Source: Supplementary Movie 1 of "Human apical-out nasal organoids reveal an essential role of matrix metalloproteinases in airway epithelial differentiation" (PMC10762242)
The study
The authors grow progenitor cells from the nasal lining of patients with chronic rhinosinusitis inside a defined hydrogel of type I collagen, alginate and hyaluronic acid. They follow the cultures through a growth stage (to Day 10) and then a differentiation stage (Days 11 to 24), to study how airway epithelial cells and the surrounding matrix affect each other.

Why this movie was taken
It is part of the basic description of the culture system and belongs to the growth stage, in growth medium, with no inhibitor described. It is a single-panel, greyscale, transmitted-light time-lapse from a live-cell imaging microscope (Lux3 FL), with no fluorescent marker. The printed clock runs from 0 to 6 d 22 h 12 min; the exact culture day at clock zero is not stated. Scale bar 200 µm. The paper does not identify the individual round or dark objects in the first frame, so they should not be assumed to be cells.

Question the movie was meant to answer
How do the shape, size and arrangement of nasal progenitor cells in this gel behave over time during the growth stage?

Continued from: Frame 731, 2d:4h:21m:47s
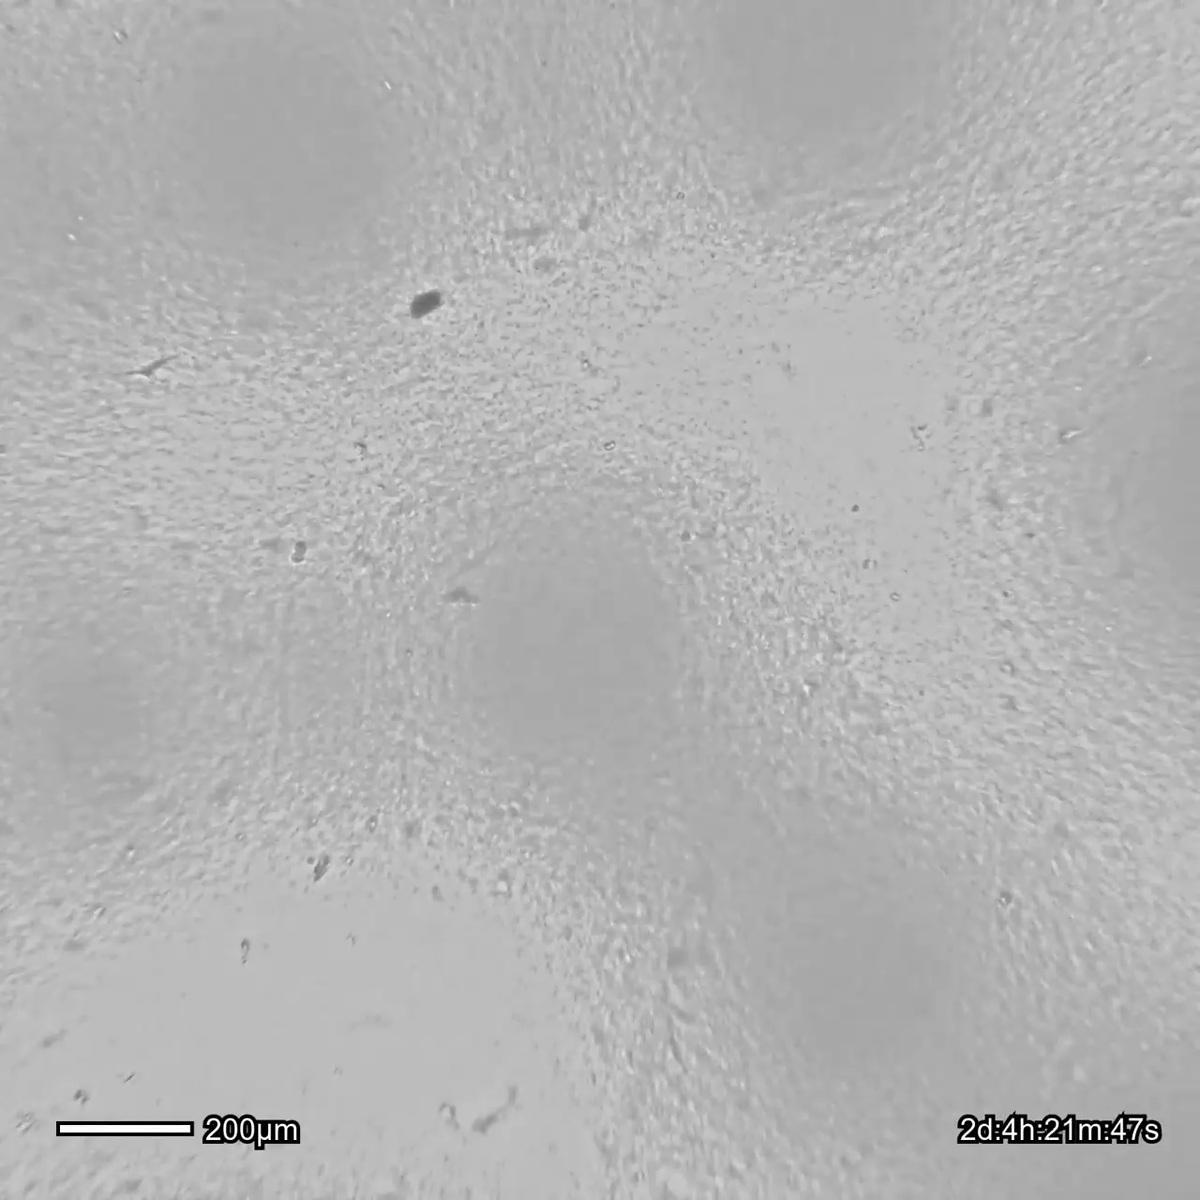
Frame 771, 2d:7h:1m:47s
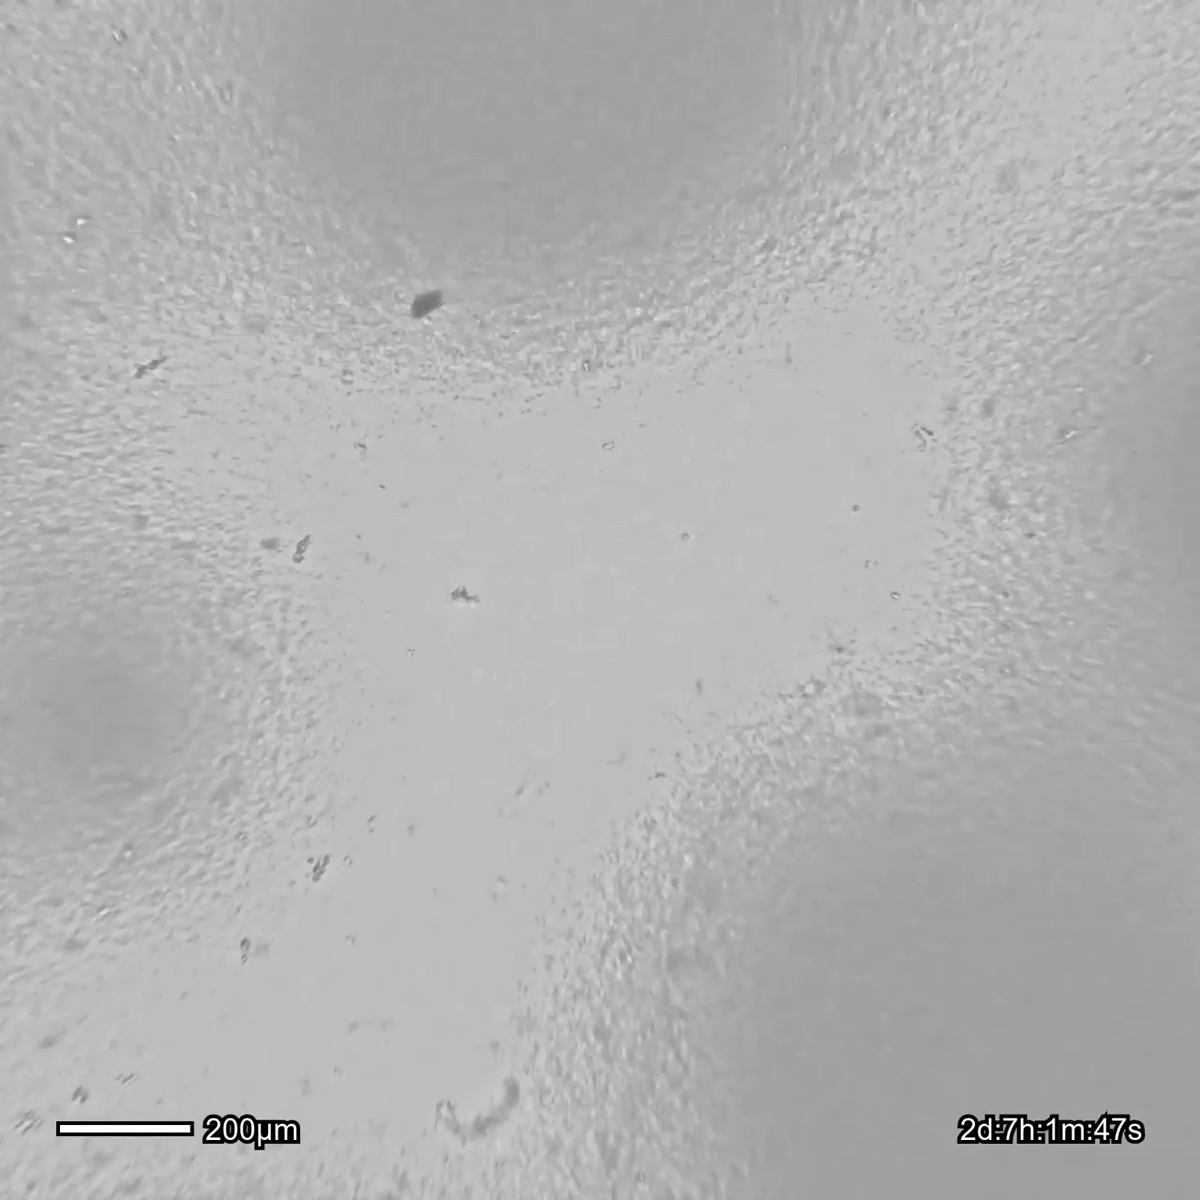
The progenitors continue to test the gel through shape changes, and spreading proves quickly reversible. The upper-left spindle pulls in from roughly 70–80 µm to a compact body about 40 µm long within 40 minutes, then lengthens again to about 55–60 µm by 2d 6h 20min and stays thick and jagged, without travelling. Its processes probably lost adhesion while myosin kept pulling, and new actin-driven ones then gripped again, as happens when a cell probes a soft matrix before committing to a direction. The two-part body left of centre, paired since day one, lengthens from about 30 to 40 µm and gains a lobed end within roughly the first 80 minutes. A new protrusion is the simplest reading; division is possible but not seen. The lobed body toward the lower left also changes outline, while many small round cells remain inactive and no clusters assemble.

The droplet explanation is now strong: two neighbouring dark areas become one larger area within 20 minutes, and the upper two do the same near the end, while cells hold position. This is coalescing condensation, not tissue fusion.

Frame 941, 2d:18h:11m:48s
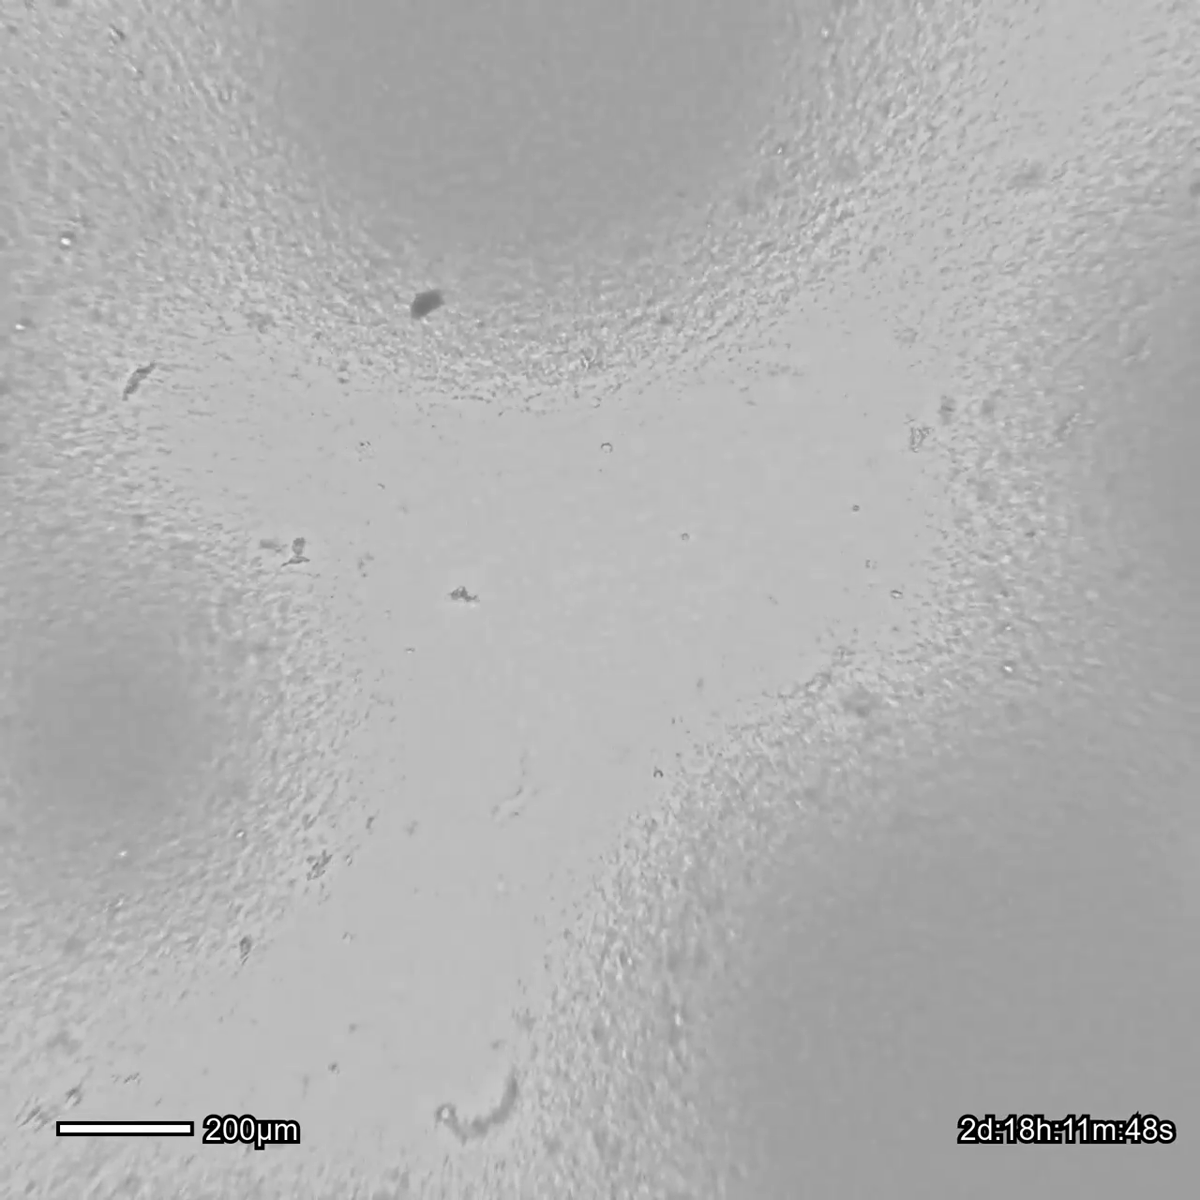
A few progenitors are now cycling between contraction and respreading, and one has begun to move. The upper-left spindle pulls in to a compact body about two hours in, then reopens by about 2d 11h 40min as a Y-shaped cell with two processes competing at one end. Later one of these is lost and a single spindle about 60–70 µm long remains, so the cell probably tried two directions before keeping one. Its centre ends about 25 µm from where it began while neighbouring specks stay put, so this is the cell's own movement, not gel drift. Probably myosin contraction released weak collagen contacts and new actin-driven processes gripped elsewhere.

The paired body left of centre now reads more clearly as two attached cells. Its lower part rounds into a distinct lobe by about 2d 10h 40min, then flattens within two hours into a base with sideways processes, and holds that shape. Rounding before respreading could suit division, but no cleavage or extra cell is visible, so adhesion remodelling fits as well.

The lobed body right of centre loosens its outline. Most small round bodies stay inactive, and no organoid is assembling.

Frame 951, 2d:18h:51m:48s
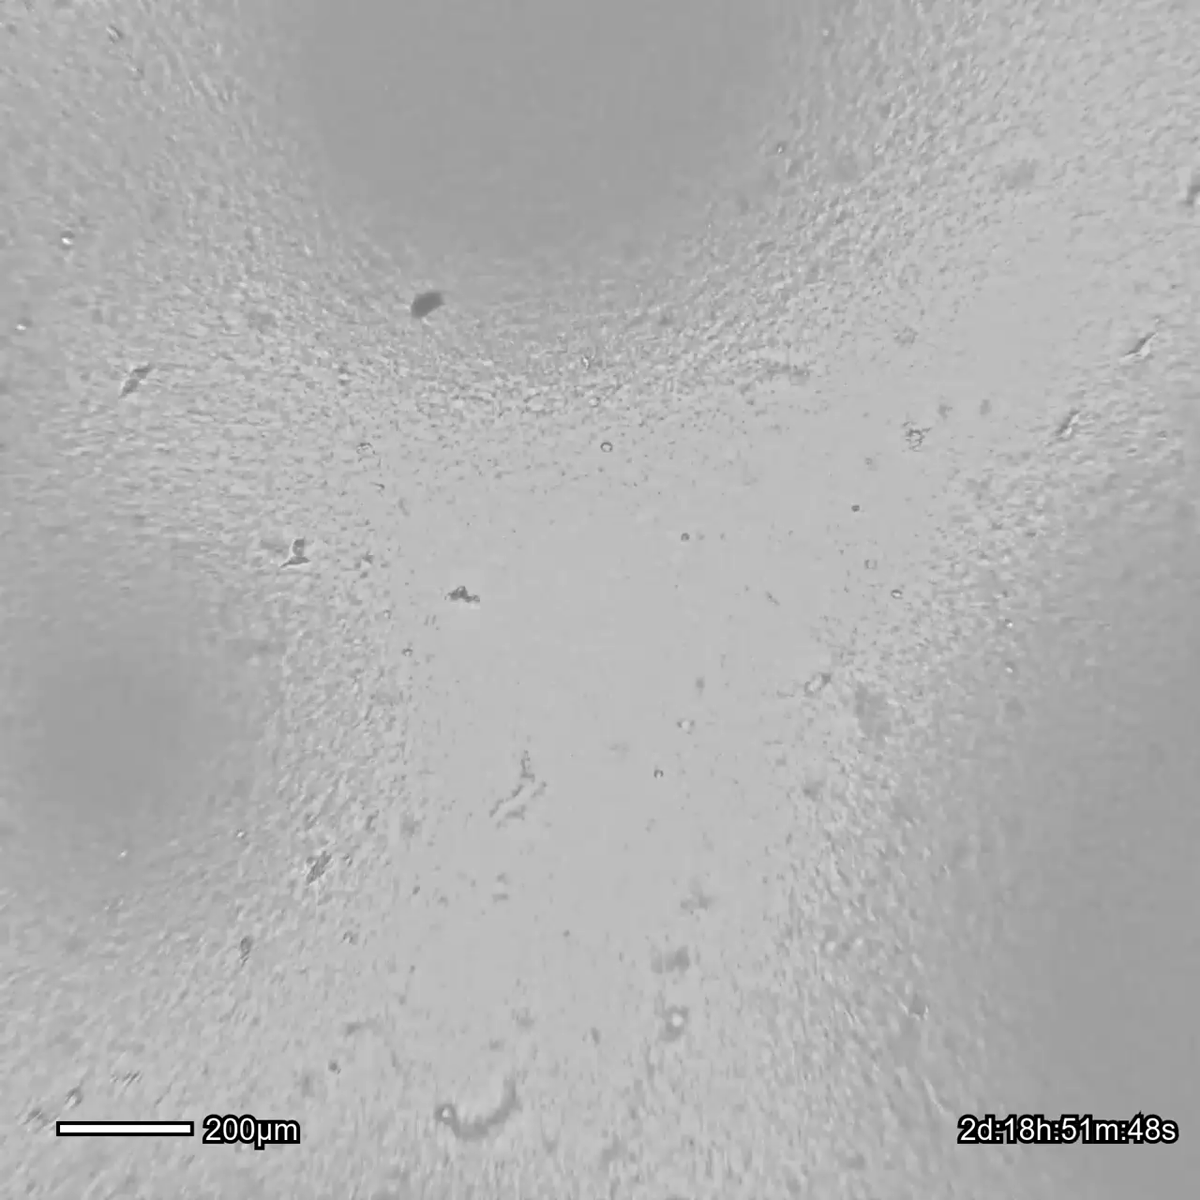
The progenitors themselves do little in these 40 minutes, but more of them prove to have left the rounded state than I had counted. As the right-hand and lower-right condensation shadows join within 20 minutes and retreat toward the edge, cells come into view already elongated. These include two spindles roughly 50 µm long at the far right, one barely visible before, and a thin, branched body about 100 µm across below the centre that was already faintly present. Their sudden sharpness is an optical unmasking, because new processes of this length would normally take hours to grow.

So my impression that only a few cells were active was partly a sampling problem. Spreading is probably occurring across the gel, with single cells holding collagen through integrin contacts.

The upper-left spindle and the paired body left of centre keep their positions and nearly the same shapes, so these attachments last at least tens of minutes. The spread cells remain separate, with no division or cluster formation visible.

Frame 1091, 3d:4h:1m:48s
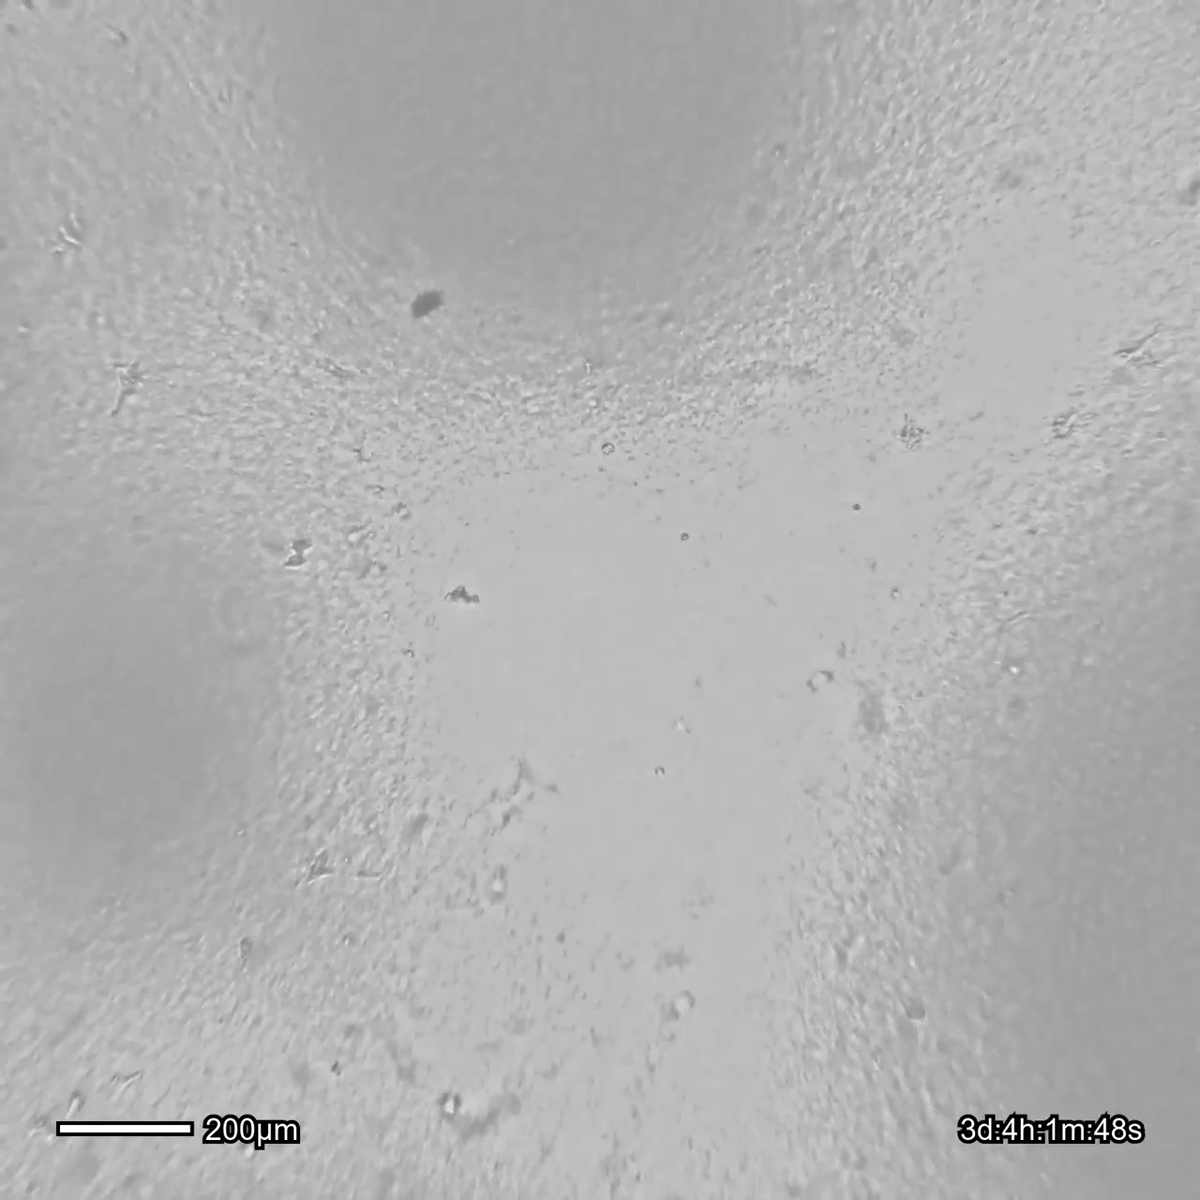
More progenitors have committed to spreading, and several have switched from simple spindles to many-pronged shapes. In the upper left, a small rounded cell opens by about 3d 1h into an irregular body roughly 60 µm long, while the long-followed spindle below it broadens and puts out several processes. The far-right spindle and the lobed body right of centre also become more jagged. Probably actin is driving several protrusions at once, each testing nearby collagen before one direction wins.

In the lower left, a cell lengthens from roughly 55 to 80–95 µm within 100 minutes, holds for about three hours, then shortens again by 3d 1h. A thin element is beside it by then; it may be a process, a migrating neighbour or a cell entering focus, and no division is visible.

The paired body only adjusts its outline. A dark clump nearer the centre stays rigidly unchanged, so it is probably debris. The branched body below the centre now looks broken up, so my reading of it as one spread cell is uncertain. No organoid is assembling.

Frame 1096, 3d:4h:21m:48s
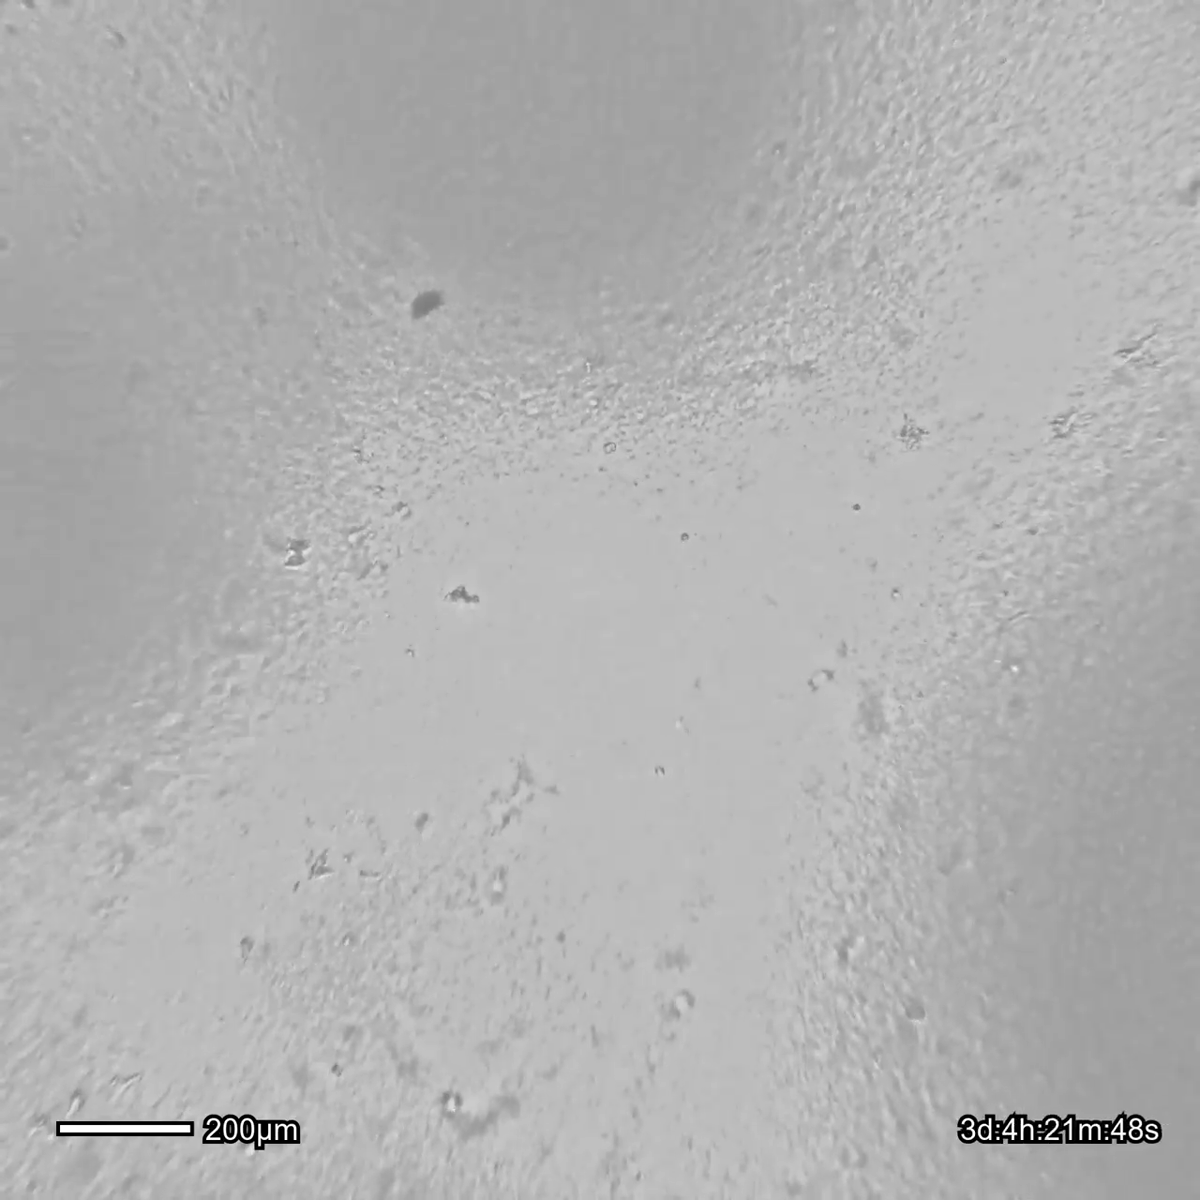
The progenitors probably did little in these 20 minutes. What changed is the lighting: the left-hand condensation shadow shifts upward and now covers the upper-left region, where the long-followed spindle and the newly opened irregular cell can no longer be made out. Both had been spread a moment earlier, and rounding up or dying together exactly as the shadow arrives would be an unlikely coincidence, so they are most likely hidden rather than lost.

Cells outside the shadow support this. The paired body left of centre keeps its position and its two joined lobes, and the jagged cells at the right are unchanged, so their grip on the collagen persists over this interval. The lower-left cell also stays in place; its tapered process now looks detached and the thin element beside it shorter, but the brightness around them changed too, so I would not call this retraction or division. No cells cluster.

